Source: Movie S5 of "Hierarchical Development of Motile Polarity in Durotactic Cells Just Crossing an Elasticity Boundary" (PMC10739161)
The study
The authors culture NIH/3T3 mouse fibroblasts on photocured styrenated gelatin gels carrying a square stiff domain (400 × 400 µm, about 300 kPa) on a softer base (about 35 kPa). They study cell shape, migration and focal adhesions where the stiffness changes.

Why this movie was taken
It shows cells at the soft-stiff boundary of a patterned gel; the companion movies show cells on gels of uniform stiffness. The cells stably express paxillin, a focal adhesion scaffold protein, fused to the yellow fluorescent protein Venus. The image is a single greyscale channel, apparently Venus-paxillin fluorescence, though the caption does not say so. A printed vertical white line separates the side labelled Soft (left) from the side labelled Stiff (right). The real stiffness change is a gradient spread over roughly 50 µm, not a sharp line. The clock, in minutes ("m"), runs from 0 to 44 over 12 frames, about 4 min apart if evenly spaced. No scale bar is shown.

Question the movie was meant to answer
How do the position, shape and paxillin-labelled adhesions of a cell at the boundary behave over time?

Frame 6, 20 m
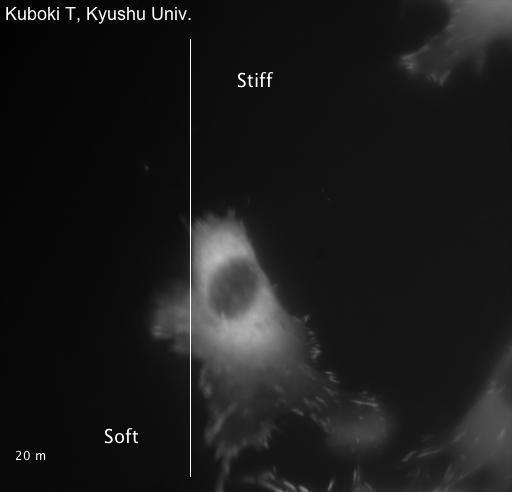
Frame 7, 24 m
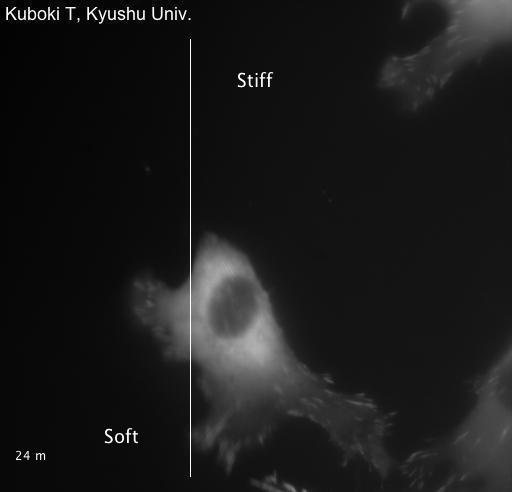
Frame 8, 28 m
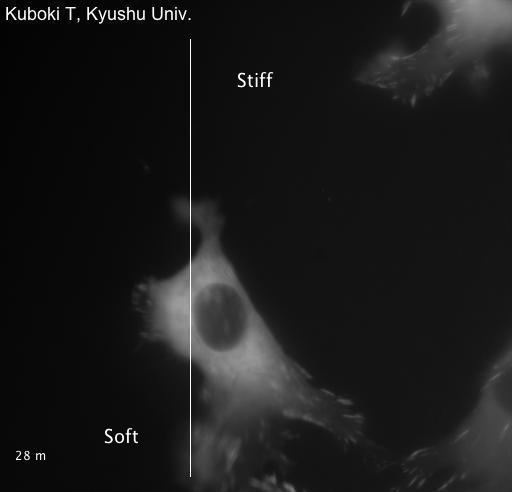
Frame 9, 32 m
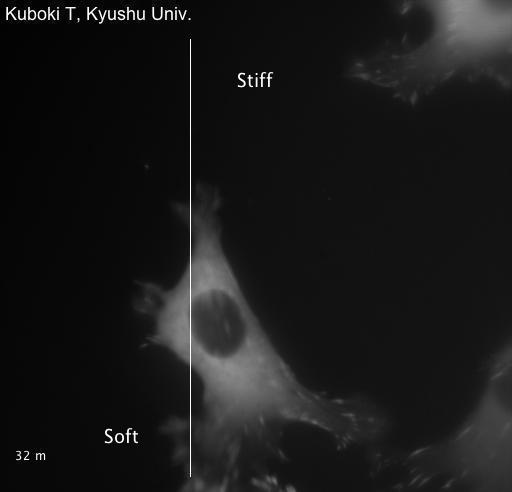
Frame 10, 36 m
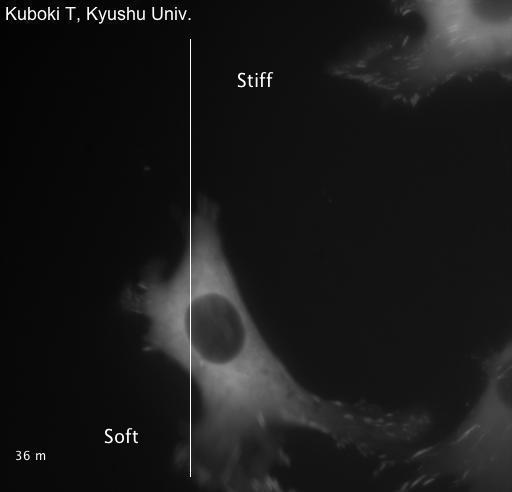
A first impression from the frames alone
Many parts of the cell change behaviour in one 4-min interval, like a partial repolarization. Frames: up to 24 m the rear retracts to a point and the nucleus advances. By 28 m the rear has put out a new lobe backward, the long stiff-side extension has shortened after coming close to a neighbor, the nucleus has moved back toward the line, and the stiff-side flank has become a long smooth arc. From then on the rear does not follow the nucleus, so the cell lengthens backward. The notes treat these as separate local events. Inference: a shared cause is possible, such as contact-triggered Rac/Rho repolarization (contact inhibition of locomotion is known in fibroblasts) or a redistribution of membrane tension when one front collapses. Four-minute sampling cannot show which event came first.

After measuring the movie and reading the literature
Front arm withdraws near neighbour as rear regrows
In one fibroblast at a soft-stiff gel boundary, one arm drew back after reaching a neighbouring cell and a lobe regrew from the former rear by the same frame, but other changes began earlier and another front kept growing, so this is not shown to be one whole-cell reversal.

No cause can be established here: this is one event in one cell, with one frame before and one after, and none of the four companion movies shows a contact to compare.

The first reader saw several parts of a fibroblast change together between 24 and 28 min and suggested partial repolarization, perhaps after meeting a neighbour. Two of the four listed changes do first appear in that interval. The rear, which had been withdrawing (top edge from y=110 to 227 px), pushed back to 194 in frame 8 and 180 in frame 9, as a dim lobe clear of background. It then stayed near there, slipping 13 px once, while the nucleus moved on. The stiff-side arm, whose tip had reached the neighbour's adhesions in frame 7, drew back about 30 px by frame 8, leaving a faint beaded strand. A gap under 7 px would be missed, so membrane contact is inferred.

The other two changes began earlier. The nucleus had drifted toward the line since 16 min and went on advancing along the cell. The flank lost adhesions gradually and became most arced only later. A soft-side lobe also began at 16 min, before contact. The arm regrew by frame 9, and a downward front kept extending. Some results do favour a shared moment: the nucleus's forward step halved in this interval by both trackers, and flank roughness fell most.

In S1 an isolated cell shortens one arm while another lengthens, so such exchange needs no neighbour; that is 1 of 4 movies, and an earlier shortening in the same cell lacked the exchange. Fixed specks argue against drift and z-summed images against focus.

The arm's withdrawal is about as likely as not to be due to the neighbour. The rear lobe may be linked or may be one more protrusion from a cell that makes many. Fibroblast contact inhibition classically includes edge contraction and protrusion elsewhere; in osteoblasts touching osteoclasts the second follows the first by about a minute. At 3, 4 or 5 min per frame (sources disagree) that order cannot be seen. Rac, Rho and tension are untested.

The paper plots this cell's outlines in Fig. S3b, including the rear spike between 30 and 40 min, but omits neighbours, and I found no discussion of the event. The useful caution is that a neighbour may have influenced the second half of this durotaxis movie. Figs S5-S7 were not checked.

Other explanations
1) Uncoordinated protrusion-retraction cycles coinciding by chance (about 40%). For: lobes at many sites throughout (stiff-side rear lobe 12-16 min, small rear ruffles 16-20 min, soft-side lobe from 16 min); S1 does likewise alone. Against: the neighbour's position and the strand just before retraction; the rear thereafter stays behind, with nucleus-to-rear distance 142, 159, 151, 171, 196 px in frames 8-12.
2) Whole-cell contact-triggered repolarization, Rac/Rho (under 10% for all changes; about 20% for arm plus rear lobe). For: shared frame, nuclear slowing. Against: earlier starts, regrowth toward the neighbour, persistent downward front.
3) Tension release when the front shortens (about 10%, overlapping with 2). For: rear lobe appears as the arm shortens. Against: the soft-side lobe grew while the arm was still extended; total area cannot be followed.
4) Contact with the bottom neighbour: the downward lobe comes close to it in frames 5-6; cannot be excluded.
5) Rear re-extension because it lies on the stiffness gradient near the line: not testable with one cell.
6) Drift, focus or splice artefact: not supported, under 3%.

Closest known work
Nearest opened: PMC4761371 (review, passages read): contact inhibition in fibroblasts, where ruffling stops, the edge contracts and new protrusions form away from contact. Same: reach, retraction, a new protrusion elsewhere. Differs: here the arm regrows, the cell does not leave and another front persists. 
PMC5482063 (passages read): osteoblast protrusions collapse on average 6 min after contact with an osteoclast, new distal protrusions about a minute after. Same time scale. Differs: other cell types and true direction reversal.
Abstract openings only: PMC5988567, PMC4552721 (neural crest), PMC4900667 (tension and secondary fronts in neutrophils). PMC3317800 could not be opened and is not evidence.
Left as new: only the setting, a single example in a cell crossing a stiffness boundary. My search on contact at a boundary returned no such report among the titles and openings shown; that is not proof of absence.

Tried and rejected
Whole-cell area as a tension test: rejected, the cell exits the lower edge from about frame 8 and masks merge with neighbours in frames 6, 7, 9 and 10. Automated rear-tip pick: frame 5 takes the stiff-side rear lobe, frame 6 the right rear corner, frame 7 the soft-side lobe, and frame 1 includes halo, so the earlier fall in nucleus-to-rear distance is approximate; top edge and raw profiles were used instead. Flank fit in frames 1-2 fails. Flank adhesion counts do not fall smoothly (26, 19, 19, 16, 16, 23, 14, 8 in frames 5-12), so the topmost position was used. The rear is not perfectly still after frame 9: top edge slips 13 px in frame 10. S2 sector lengths fluctuate with no clear event. No test of synchrony was made: 12 frames and one cell cannot support one.

